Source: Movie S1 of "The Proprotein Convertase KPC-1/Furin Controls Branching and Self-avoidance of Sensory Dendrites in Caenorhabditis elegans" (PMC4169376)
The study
The authors study how the sensory neuron PVD of the nematode C. elegans forms its dendritic arbor, and test what the proprotein convertase gene kpc-1 (furin homolog) does in it, comparing mutant with wild-type animals.

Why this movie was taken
It is the wild-type reference for time-lapse imaging of PVD; a kpc-1 mutant was filmed separately. One living, immobilised larva at the L3 stage is seen from the side, showing the left PVD. Single greyscale panel; ventral is at the bottom, dorsal at the top. GFP from the transgene wdIs52 (F49H12.4::GFP) marks PVD. The biggest bright spot on the right is the PVD cell body; small bright spots are gut autofluorescence, not neuron. Each frame is a projection of spinning-disk confocal planes (0.5 µm steps, 63× objective), one every 5 min. Imaging was begun around the start of secondary branch development. The printed clock (hours:minutes) runs from 00:00 to 03:40. Scale bar 20 µm.

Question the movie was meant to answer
How does the dendritic arbor of PVD change over time in a wild-type L3 larva, and where do its branches grow or retract?

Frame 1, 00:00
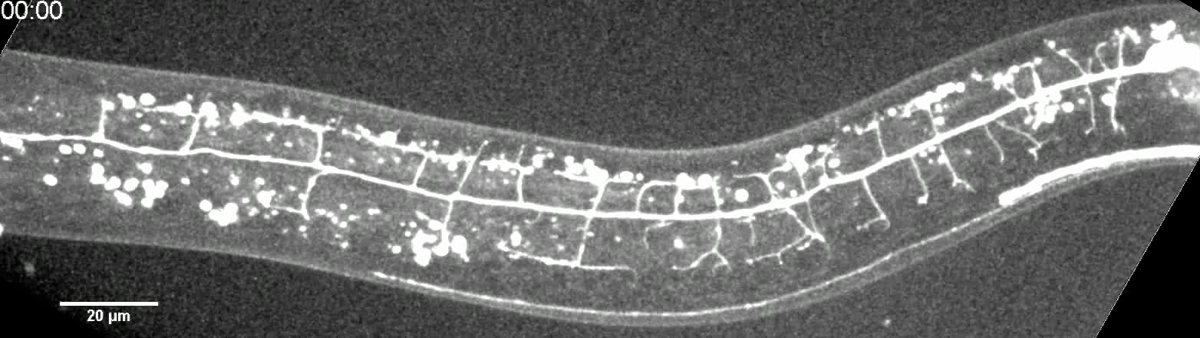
PVD is a nociceptive sensory neuron that responds to harsh touch and cold, and it spreads its dendrites between the epidermis and the body-wall muscle. From the cell body, a primary dendrite runs toward the head along the lateral midline. Secondary branches leave it at right angles, turn at the sublateral lines to form longitudinal tertiaries, and then send quaternaries over the muscle, building candelabra-like "menorahs". In other work, epidermal SAX-7/L1CAM and MNR-1, with muscle-derived LECT-2, form a guidance complex read by the dendritic receptor DMA-1 [PMC5079751]. Branches also retract, and self-avoidance keeps neighbouring tertiaries apart. KPC-1 is a protease that cleaves proproteins, so the experiment asks which steps of growth, turning or retraction need it; this wild-type animal sets the reference.

At the start, PVD has a complete primary across the field and many secondaries on both sides, so branching is already well under way. Dorsally, several secondaries have reached the sublateral line and turned, and in the close-up two dorsal tertiaries lie end to end with a small gap. Ventrally the arbor is less complete: one mid-body menorah already has both tertiary arms, while the headmost secondary bears a single headward arm and those nearer the cell body end in short, forked tips. Tailward of the mid-body menorah, a thin secondary still ends well short of the sublateral line. Quaternaries are scarce. The ventral line is probably PVD's axon in the nerve cord.

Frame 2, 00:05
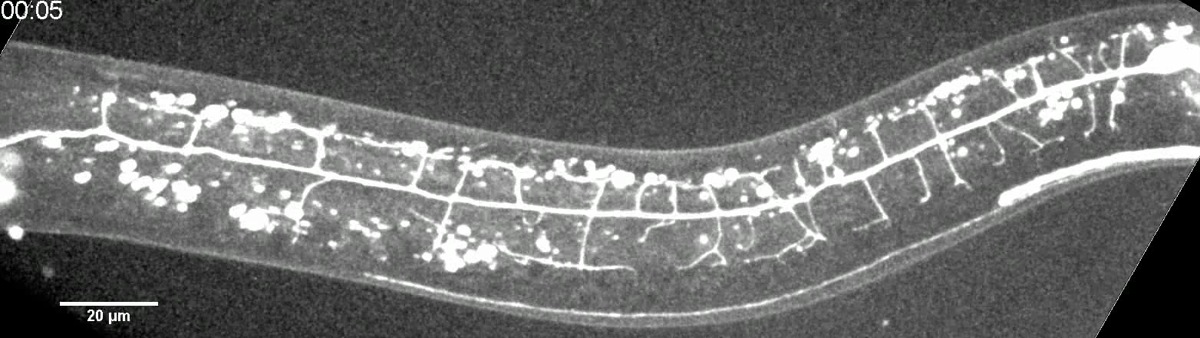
PVD keeps its main framework over these five minutes while its fine tips remain active. The primary and most secondaries persist as the same branches. The largest displacement, at the head end, is the larva shifting: the primary bends and the gut granules move, so it is not dendrite growth.

Allowing for that shift, the headward-pointing dorsal tertiary in the close-up seems to reach about 2 µm nearer the next secondary, though adjacent gut granules blur its tip and a gap remains. Toward mid-body, a dorsal secondary that ran obliquely past the sublateral line now appears to turn tailward along it, and a ventral secondary shows a fine oblique side branch. These look like tips sampling the epidermal surface, probably by actin-driven extension, with DMA-1 contacts stabilising those on the guidance tracks. A slight roll could also reveal fine branches, so persistence matters. Ventral arms near the cell body stay short, with no clear large retraction.

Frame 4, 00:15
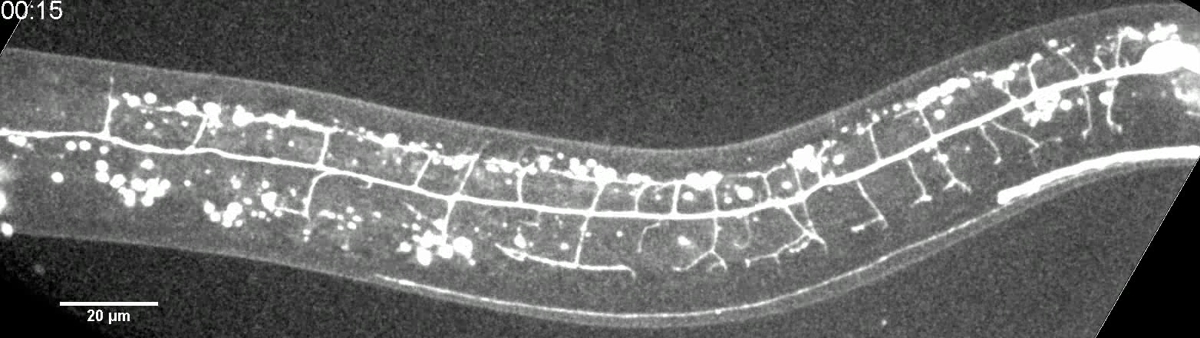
PVD is beginning to extend past the sublateral line, toward the quaternary stage, while its primary and secondary framework holds. The headmost dorsal secondary now carries a fine process about 4 µm dorsal to its turning point. Faint traces were already present there, so this may be part growth and part better visibility as the larva moves and straightens. Toward mid-body, another dorsal secondary also reaches slightly beyond the tertiary level. These are probably young quaternaries or exploratory tips following DMA-1 guidance cues over the muscle; persistence will tell.

The nearby headward dorsal tertiary did not keep advancing: its visible tip is again about 5 µm from the next secondary, so the approach I noted was either transient or blurred by granules.

Shifting gut granules have exposed the headward arm of the best-developed ventral menorah. Its tailward arm still ends several micrometres from its neighbour, and ventral tips near the cell body remain short, showing little net growth.

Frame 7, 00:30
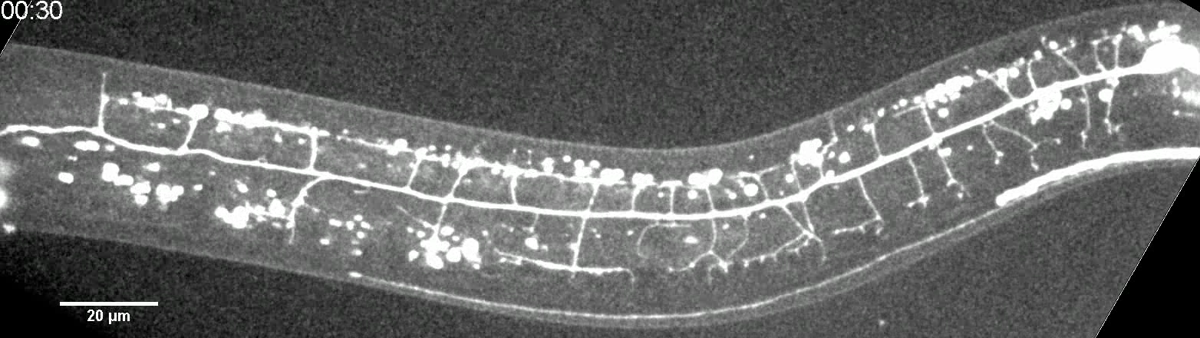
PVD is now building out its ventral mid-body arbor, and its sister branches are starting to meet. Just tailward of the best-developed ventral menorah, the short secondary lengthened and at 00:25 curved tailward, so that its tip came within about 1-2 µm of a side tip from the neighbouring menorah's headward arm. By 00:30 both tips have withdrawn and about 5 µm separates them. A loss on both sides within five minutes fits self-avoidance, known in PVD as contact followed by mutual retraction [PMC6605669], though true contact cannot be resolved in a projection. One branch tailward, a hooked secondary also extended ventrally; it met the tailward arm of that menorah at 00:25 and is still joined to it or crossing it.

Closer to the cell body, a ventral secondary's headward arm advanced by about 2-3 µm, so growth has begun there too. Short ventral spikes on another arm are probably exploratory filopodia or young quaternaries.

Near the headmost ventral secondary, a stub on the primary, first seen at 00:15, hooks headward along it. In other work SAX-7 is enriched around the seam cells beside the primary [PMC4811766], so the tip may be held by that local cue.

The headmost dorsal process persists and is slightly longer, favouring a quaternary over a brief probe.

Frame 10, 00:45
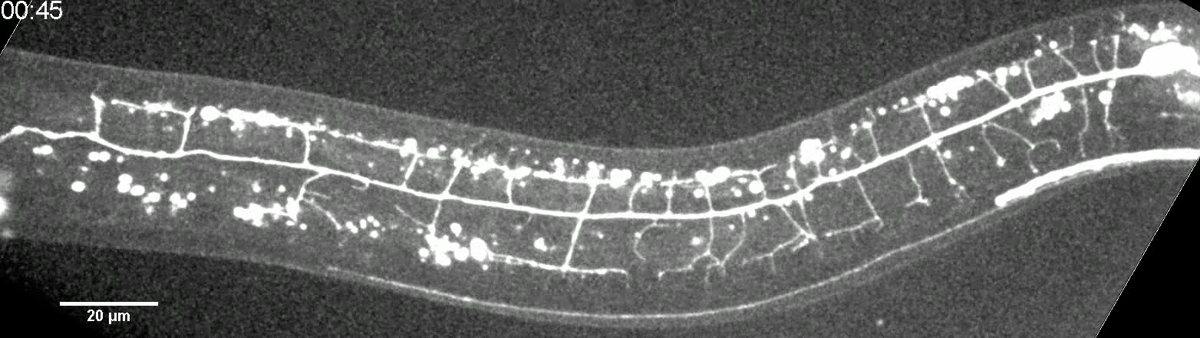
PVD is now extending tertiary arms toward their neighbours. Toward the cell body, the headward tertiary arm I saw advancing has gained about another 3 µm and nearly reaches the neighbouring secondary, probably by following the sublateral guidance track. The gap beside the best-developed menorah narrows slightly, from about 8 to 6.5 µm, as the neighbour's headward arm advances. The secondary that withdrew into this space at 00:30 remains short and curled. One branch tailward, the hooked secondary and the arm it met stay joined or crossed.

The headmost ventral secondary is also branching: an oblique process lengthens tailward over successive frames to about 9 µm, and a shorter fine branch appears just above it. The stub on the primary persists too, as a headward hook of about 4 µm that runs beside the primary.

The headmost dorsal process looks fainter and bent, and its secondary bulges tailward toward the opposing tertiary, leaving a gap of 2–3 µm; posture or focus could explain both. Some ventral spikes fade while others appear, including the first short prong on the best-developed menorah, as expected if most actin-driven probes retract unless stabilised.

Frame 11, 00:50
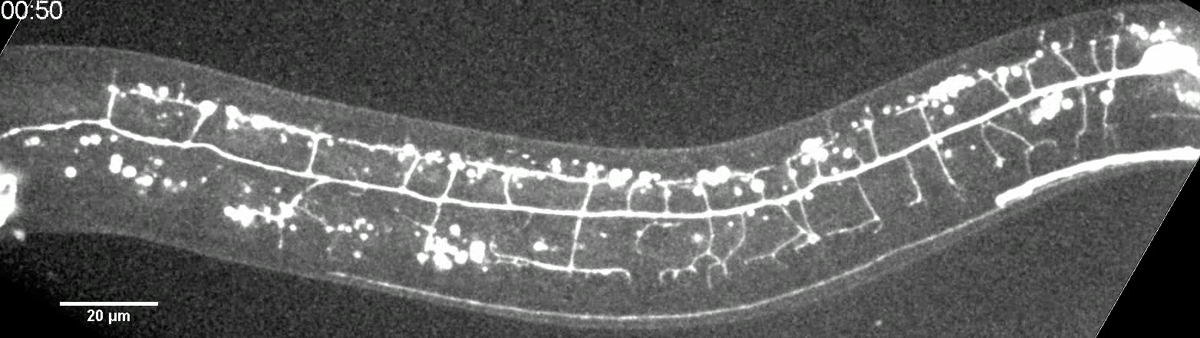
PVD changes little in its framework over this interval, and most growth is confined to fine tips. The headmost dorsal secondary moves about 3 µm tailward together with the primary and nearby gut granules, so the larva shifted there and the dendrite did not grow. Its dorsal process is still present, faint but straighter and about 3 µm long. The opposing tertiary still stops short of this secondary.

In the ventral mid-body, the menorah just tailward of the remaining gap now shows clearer short ventral prongs, probably exploratory tips or young quaternaries sampling the surface. Its headward arm and the menorah across the gap stay roughly 6–7 µm apart, and the arm advancing from the cell-body side has paused a few micrometres short of contact.

At the headmost ventral secondary, the oblique branch remains about 8 µm long. The shorter branch above it and the hooked stub on the primary are both fainter; retraction is possible, but the shift could hide them.

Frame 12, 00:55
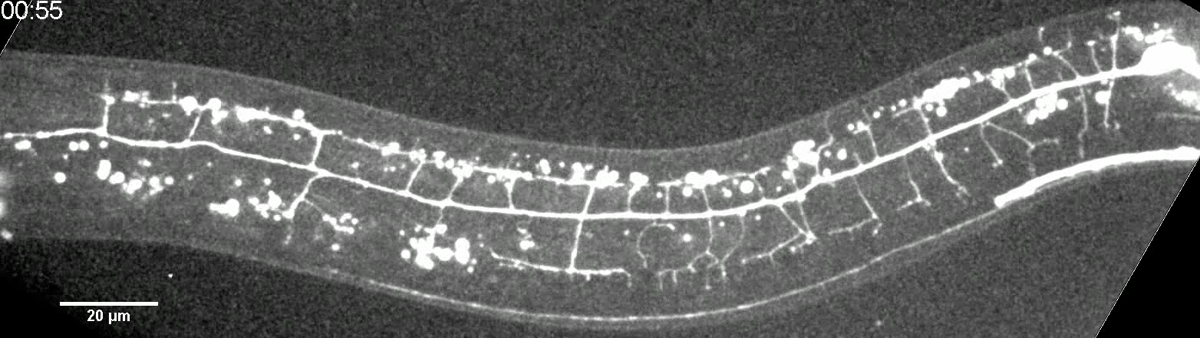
PVD is now starting quaternaries on its ventral as well as its dorsal side. In the ventral mid-body, the menorah tailward of the remaining gap sends several prongs toward the ventral muscle. Two on its headward arm lengthen from about 1.5 to 3 µm in five minutes, and one is the arm's own tip, which has turned ventrally. The roughly 6 µm gap therefore stays open at least partly because both facing arms end in downturned tips and no longer grow along the sublateral line. This is how a menorah takes shape, probably as DMA-1 follows the guidance cue out over the muscle.

Although the larva has shifted at the head end, the headmost dorsal process is still there at about 3–4 µm, and a second, similar process stands on the neighbouring tertiary. Their persistence makes young quaternaries more likely than brief probes. The headmost turning point also shows a short headward spur, perhaps a new tertiary tip. Granules obscure the gap behind it, so contact cannot be judged.

The headmost ventral secondary keeps its oblique process, while the stub on the primary is barely visible. Near the cell body, one dorsal branch reaches several micrometres farther dorsally; growth is possible, but a slight roll could have exposed it.

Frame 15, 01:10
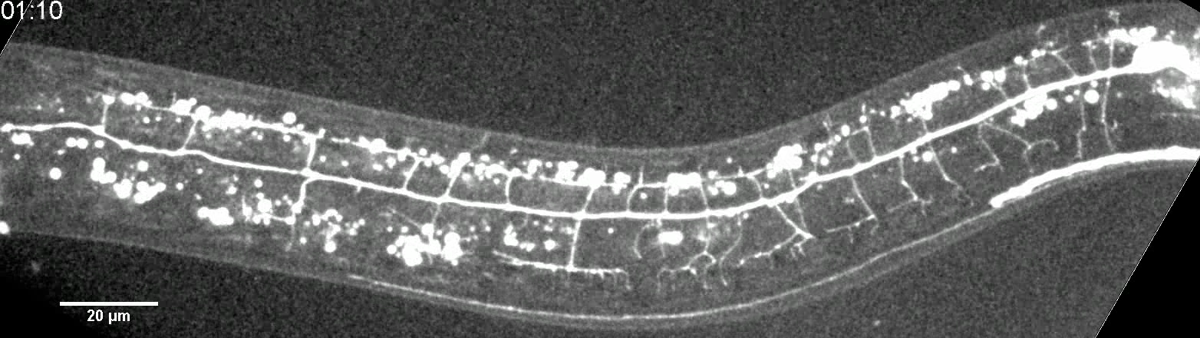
PVD is now separating branches that had met and adding ventral quaternaries. In the ventral mid-body, the hooked secondary and the menorah arm that it had touched or crossed since 00:25 come apart at 01:00. They then stay about 1–1.5 µm apart, each tip turned ventrally and running beside the other. This looks like contact followed by a small retreat and a change of course, as self-avoidance would produce, although branches at slightly different depths could also cross and part in projection.

The best-developed menorah, which had at most one or two short prongs, carries several by 01:10, mostly 1–2 µm long. Its tertiary keeps an almost constant distance from the ventral nerve cord, so a roll is unlikely to have exposed them; they are probably young quaternaries. The gap beside it remains near 6 µm, and the curled secondary within it swings without clear net growth. The headward arm from the cell-body side still stops a few micrometres short of its neighbour.

The headmost dorsal process stays through 01:05, when it measures about 4 µm, then is lost at 01:10 as many more gut granules appear. The imaged depth probably changed there, so I would not call this retraction. At mid-body, faint processes dorsal to the tertiary line may be new quaternaries, if they persist.

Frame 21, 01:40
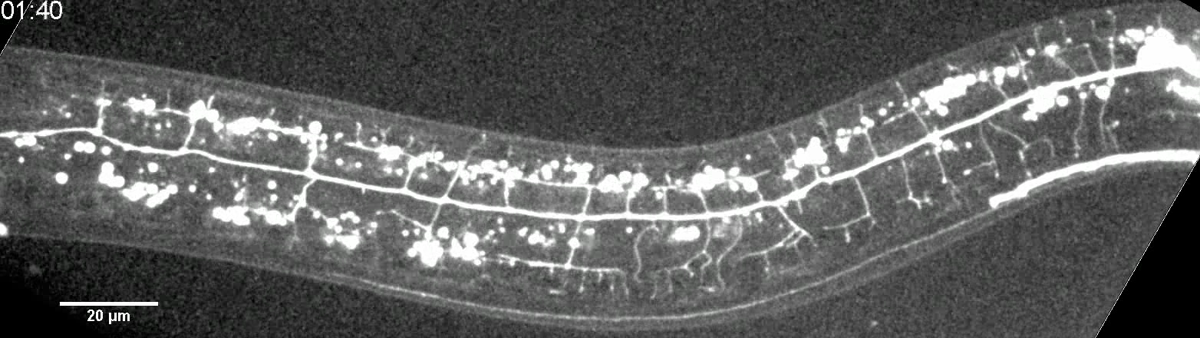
PVD is now growing quaternaries along much of its arbor, ventrally and dorsally. The best-developed ventral menorah becomes a comb: by about 01:30 at least five prongs, 2–4 µm long, stand at fixed places along its tertiary, roughly 3 µm apart. One prong already turns along the body axis at its tip. Dorsal to the mid-body sublateral line, processes become distinct one after another from about 01:10, and by 01:40 many tertiaries carry spikes 2–4 µm long. A roll at 01:40 may exaggerate the dorsal number, especially near the cell body. The headmost dorsal process is visible again, so its loss at 01:10 was indeed not retraction.

The ventral gap beside the comb is being filled by the same secondary that withdrew at 00:30. It straightens and extends ventrally by about 4 µm between 01:10 and 01:40, between the two downturned arms and apparently without merging with either. A branch that recoils can thus try again on another path.

Growth remains selective. The hooked stub on the primary, visible on and off since 00:15, is about 4 µm long at 01:25 and withdraws to a nub by 01:30, then begins again, reaching about 2 µm by 01:40. It stays close to the primary; in other work, SAX-7 there can trap branches when KPC-1 is missing [PMC4811766].

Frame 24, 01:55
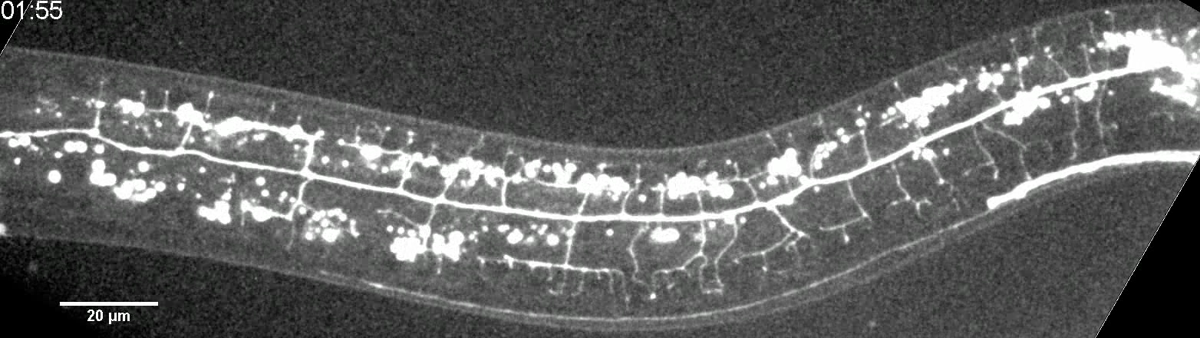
PVD is consolidating its quaternaries while discarding off-track growth. In the close-up, four dorsal processes 2–4 µm long remain along the same tertiary throughout these fifteen minutes, and similar spikes persist nearer the head. Their regular, outward growth is consistent with DMA-1-dependent stabilisation over the muscle. On the ventral comb, the prongs keep their places, and the downturned tailward end of the tertiary lengthens from about 5 to 7.5 µm toward the nerve cord. Further prongs appear on the comb's headward half. A ventral spike, about 3 µm long, also becomes clear beneath the granule-covered menorah, though shifting gut granules help expose it.

By contrast, the regrown stub on the primary bends at 01:45, then is nearly gone by 01:50. This second failure at one site suggests that the dendrite can restart growth there but cannot keep the branch.

In the ventral mid-body gap, the secondary that filled it curls its tip tailward and nearly touches the neighbouring menorah, with no clear recoil. One menorah tailward, a quaternary tip runs along the body axis for about 4 µm, toward its neighbour. Near the cell body, a curled ventral branch has opened its loop, perhaps by tip retraction, perhaps through posture.

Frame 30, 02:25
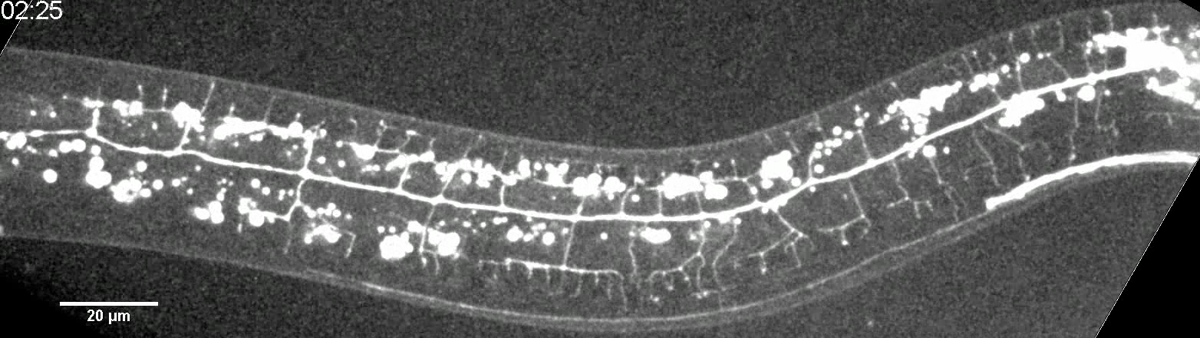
PVD is now extending its ventral quaternaries and sending their tips along the body axis. The comb on the best-developed ventral menorah is complete, with about seven prongs roughly 3.5 µm apart that keep their places, which suggests stabilised quaternaries, probably held through DMA-1 contacts. In other work quaternaries follow SAX-7 stripes over the muscle [PMC5079751]. One menorah tailward, fine longitudinal processes from the quaternary tips form a strand that lengthens from about 4 to 8 µm by 02:15, crossing another quaternary in projection.

The secondary filling the mid-body gap appears to touch the comb's downturned end at 02:00 and the opposite arm at 02:20, and each time is apart again within five minutes. Such brief meetings fit self-avoidance, but overlap at different depths is possible.

Headward, the headmost menorah's tailward arm emerges from behind gut granules and bends ventrally. Its downturned tip lengthens gradually from about 2.5 to 4 µm, so this is more than exposure. The granule-covered menorah also shows a second ventral prong and a clearer tailward arm, though moving granules help reveal both.

Meanwhile, a roughly 9 µm branch that veers from this menorah back toward the primary fades to a faint trace, by thinning or by leaving focus. Dorsally, one quaternary near the head reaches farther outward, and most others persist.

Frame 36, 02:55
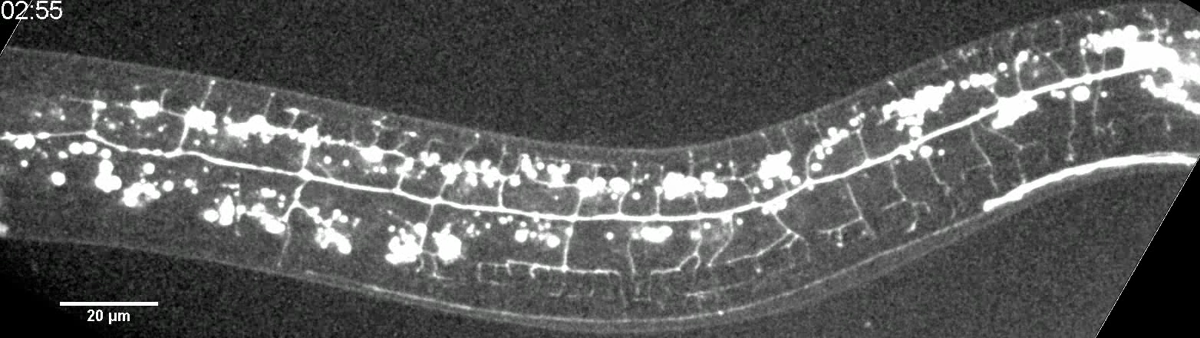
PVD adds few new ventral prongs now and is mainly extending and reshaping the ends of existing branches. In the close-up, the headward arm of the headmost ventral menorah becomes a forked end. Its ventral spike, about 3 µm long at first, reaches 4-5 µm by 02:30 and persists, while a thinner dorsal branch becomes traceable over the next frames. Moving granules reveal part of this, especially the dorsal branch.

On the mid-body comb, one more prong appears between the two headmost ones at about 02:40, and prong tips bend along the body axis. One menorah tailward, the longitudinal strand at the quaternary tips grows to about 12 µm by 02:35 and then holds, so PVD is adding a further order of fine branches over the muscle. Near the head, one dorsal quaternary also gains a T-shaped tip and its neighbour bends, while the others keep their length, as expected of stabilised branches.

Just toward the cell body from the comb, a headward ventral tertiary that had stopped almost 4 µm short now appears to reach its neighbour, suggesting that tertiary gap-filling continues alongside quaternary growth. Whether the two branches touch or only overlap is unclear. Granules now cover the downturned tip I measured, so its fate is unclear.

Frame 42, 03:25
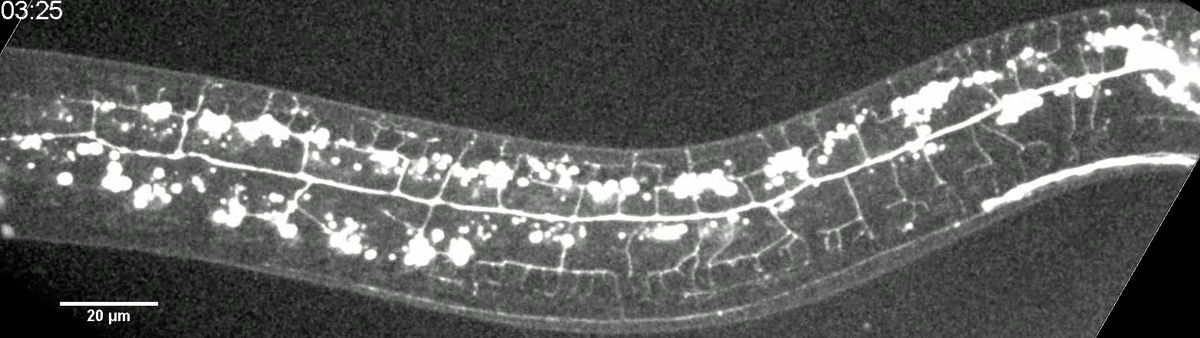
PVD is now refining its quaternaries, with some growing, some turning and others being lost, while its primary and secondary framework holds. In the close-up, the headmost prong of the ventral comb lengthens from about 3-4 µm to at least 6 µm by 03:10 and is kept. Under the granule-covered menorah, the tailward prong bends and runs along the body axis. Its headward partner is gone from 03:00 onward, by retraction or because granules hide it.

Dorsally, a quaternary that arched tailward fades from about 03:05 to a short remnant, while the neighbouring T-shaped and hooked ones persist. Such selective loss could reflect poor DMA-1-dependent stabilisation or self-avoidance, but contact with a sister branch cannot be resolved.

The off-track branch running back toward the primary is distinct again at about 8 µm, so it was kept and a focus change better explains its fading. Tailward of the comb, the headward ventral tertiary parts from its neighbour at about 03:10 and reaches it again by 03:25, so the boundary between these sister arms is still shifting.

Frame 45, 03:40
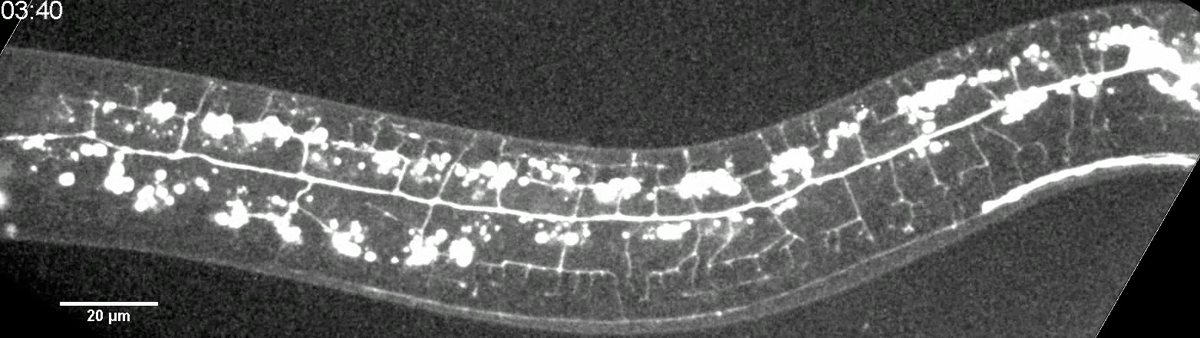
PVD ends the recording still remodelling its quaternaries on a stable primary and secondary framework. In the close-up, the dorsal quaternary with the branched tip, probably the T-shaped one I described as persisting, thins from 03:30. By 03:40 only a few beads remain where its tip was, and its stem is barely traceable. Just tailward, a short, faint process becomes distinct at about 3 µm with a hooked tip by 03:35 and holds, while the straight quaternary on the headward side keeps its length. Loss beside gain suggests local turnover rather than a general focus change, perhaps because DMA-1-dependent stabilisation differs between neighbours, although thin tips can leave the imaged depth.

The ventral comb and its gaps change little: its prongs blur at 03:30 and return, so they were not retracted. Nearer the cell body, a ventral branch that had opened its loop shows a curled end again, by bending or tip growth.

Over the whole movie, lasting growth lies mainly in sublateral tertiaries and outward quaternaries, while many probes are lost.

